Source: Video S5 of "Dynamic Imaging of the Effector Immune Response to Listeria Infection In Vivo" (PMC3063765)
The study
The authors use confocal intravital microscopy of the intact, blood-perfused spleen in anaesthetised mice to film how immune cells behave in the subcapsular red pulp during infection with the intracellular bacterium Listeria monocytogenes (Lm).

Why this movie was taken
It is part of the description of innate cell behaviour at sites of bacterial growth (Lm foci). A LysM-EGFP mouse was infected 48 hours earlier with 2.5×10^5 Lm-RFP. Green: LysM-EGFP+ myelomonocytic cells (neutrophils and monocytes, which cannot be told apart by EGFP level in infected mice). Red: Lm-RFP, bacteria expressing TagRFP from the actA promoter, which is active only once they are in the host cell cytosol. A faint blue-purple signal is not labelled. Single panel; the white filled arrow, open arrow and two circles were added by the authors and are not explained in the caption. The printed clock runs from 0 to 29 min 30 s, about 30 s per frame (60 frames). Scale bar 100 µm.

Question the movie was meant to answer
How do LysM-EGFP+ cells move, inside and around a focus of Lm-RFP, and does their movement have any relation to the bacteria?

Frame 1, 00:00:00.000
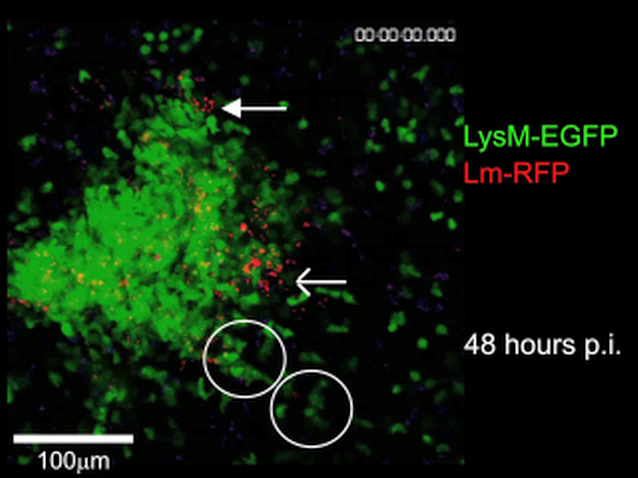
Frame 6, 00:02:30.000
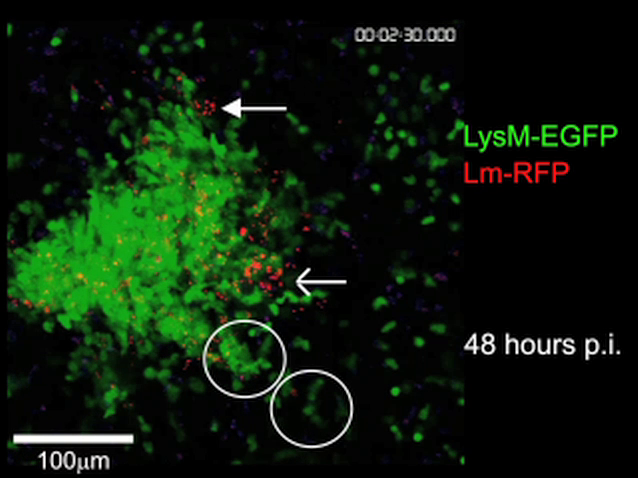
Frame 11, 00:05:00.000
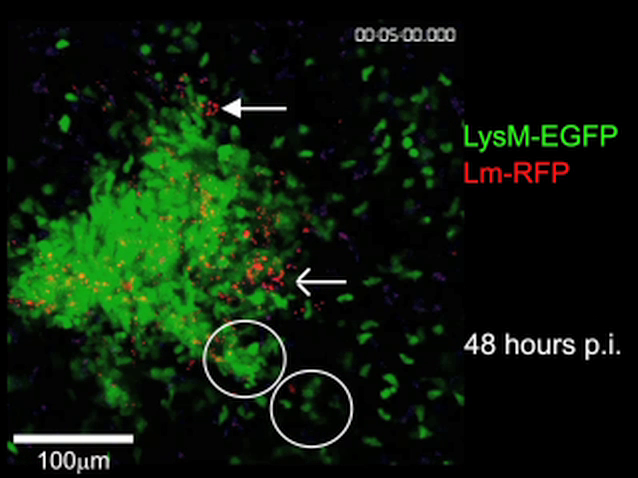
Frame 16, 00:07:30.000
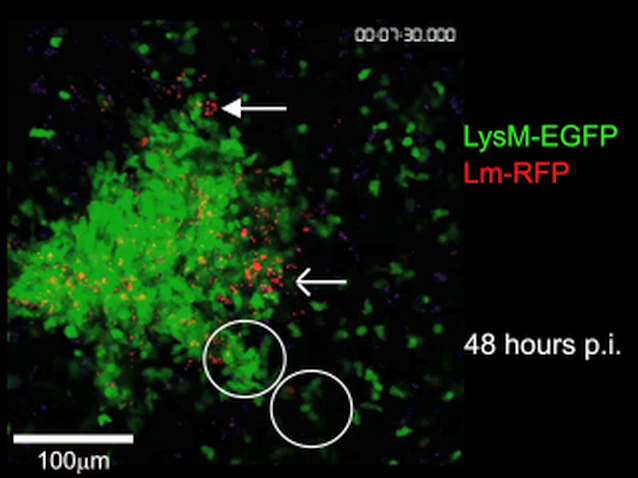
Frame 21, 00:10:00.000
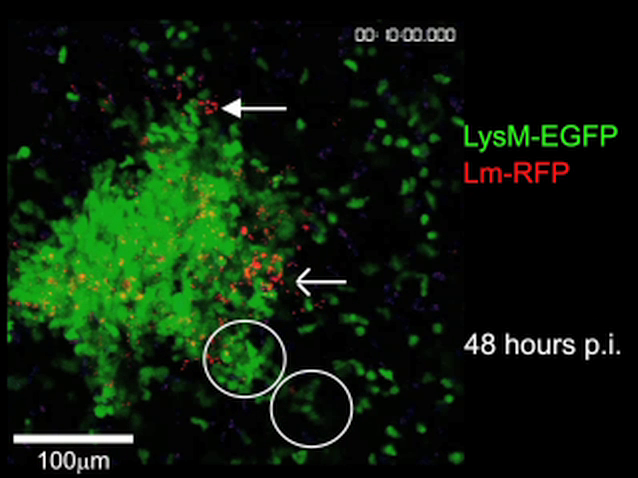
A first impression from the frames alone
Net inward traffic does not enlarge the focus or visibly empty its surroundings. Seen: among the cells followed, far more ended closer to the focus than farther away (66 against 8 in the notes), yet the packed EGFP+ area does not obviously expand over 29:30 and its side toward the filled arrow recedes. Scattered cells also remain outside throughout. Inference: arrivals may be balanced by exit out of the plane or into blood, by death or loss of EGFP, or by tighter packing, while cells are resupplied from blood or other depths. A focus with high turnover would be functionally different from a static granuloma-like mass. Cells leaving from the crowded edge may be harder to track, so the inward count could be biased.

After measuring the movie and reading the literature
Inward cell traffic shows no missing cells
In one film of a Listeria focus in a mouse spleen, 93 of 102 clearly displaced tracks went inward, but few cells reached the focus in half an hour and its area ended 8-11 % larger, so the film gives no sign of cells going missing, although losses in depth could not be tested.

The first reader saw a paradox: cells stream toward the Listeria focus, yet it seems not to grow and its surroundings do not empty. High turnover would explain that. What this movie cannot test comes first: exit in depth, death in the core and replacement of labelled cells. It shows one focus, in 2D, cut by the field edge.

The inward bias is real. After drift correction 93 of 102 displaced tracks ended nearer the focus. Loss of outward cells at the crowded edge does not explain it, because the ratio is most extreme in open pulp 60-100 um away (33:1). The authors report the bias themselves, with an uninfected control (Fig 4).

The lack of growth did not hold. The packed area is 8-11 % larger at the end at 4 of 4 thresholds. The eye is drawn to the tip at the filled arrow, which does recede (mean green 90 to 42), but gains elsewhere exceed losses (5,950 against 3,130 um2). Growth is uneven: frames 21-40 shrink, and at the lower of two thresholds nothing is gained after frame 20. A late fall in sharpness means a focus change may contribute.

Is the growth too small for the arrivals? No. Only 4 of 93 inward tracks ended within 10 um of the focus. Density times velocity gives about 13 cells per 30 min next to the edge (3.5-23) and up to 28 farther out. Synthetic discs on the rim show that the measured growth equals about 18-45 bright cells. There is no shortfall to explain, though the error is too wide to call the balance closed. A satellite cluster also gained about 1,300 um2. Edge inflow was weakest in the third in which the area shrank, a suggestive match from three points.

The surroundings stay populated overall (0.069 to 0.064), but thin above the focus (0.068 to 0.038). Resupply is inferred; the paper states continuous recruitment from blood. The nearest known result, in liver foci, counts entry and sees no exit (PMC5958313). Three other movies could not test the balance, and none of them showed the bias.

Verdict: directed migration is already in the source paper. The claimed mismatch is not real as measured here. Turnover remains possible, untested and not called for.

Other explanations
1. High-turnover steady state (exit, death or EGFP loss offsetting arrivals): about 15 %. For: 3,130 um2 is lost; the area shrinks in frames 21-40; at threshold 70 there is no net growth after frame 20; estimated flux falls from 28 to 13 cells toward the edge (overlapping intervals). Against: net area gain over the movie at 4 of 4 thresholds; lateral exit is rare at 30-100 um (52 in, 5 out). Exit in depth or death in the core: untested.
2. Area gain partly from a focus change rather than added cells: about 15 %. For: sharpness outside drops after about frame 36. Against: much of the gain at threshold 70 comes before that, and bacterial red is stable (99.5th percentile 139-144).
3. Tighter packing as the main sink: about 5 %. The core dark fraction goes from 4.5 to 2.8 %; the display plateau hides the rest.
4. Inward count biased by loss of outward cells at the edge: very unlikely (below 5 %), as the bias is strongest far from the edge (33:1) and survives drift correction. Identical reversed-time counts exclude a time-direction preference of the linker, not a detection bias. Fig 4 agrees.

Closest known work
Nearest: PMC5958313 (opened). Liver Listeria foci, LysM-EGFP, day 3: 12 +/- 3.47 cells per min per 1e7 um3 entered and none were seen migrating out; others skirted the border. Same: one-way entry, counted. Differs: organ and day; no focus growth in the part read. What is left as new here is only a rough area-against-inflow comparison in one spleen focus, which shows no anomaly.
PMC3063765 (opened, source): same inward migration and continuous recruitment; no budget within a movie.
PMC9038224 (opened at passages): swarming review; GRK2 desensitisation limits swarms, and cells may leave aggregates for new sites. Not Listeria in spleen.
PMC8442869 (opened at passages): splenic monocyte clusters in recall infection; neutrophil dynamics not monitored.
PMC4509513 (abstract only): macrophage replenishment in zebrafish granulomas.

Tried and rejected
Area and flux in S3, S4, S6: confounded by dextran flash, fading, small fields and few tracks. Core brightness as packing: display plateau. Track starts and ends as resupply: broken links give the same pattern (179 of 269 starts and 183 of 269 ends in mid-field). Contour crossings: too few (4 in, 1 out). A first calibration with 88 um2 discs only was narrower than the data allow; it was widened to two sizes and two brightness levels, and the claim that the budget closes was dropped. The reader's 66:8 could not be traced; an independent count was made.

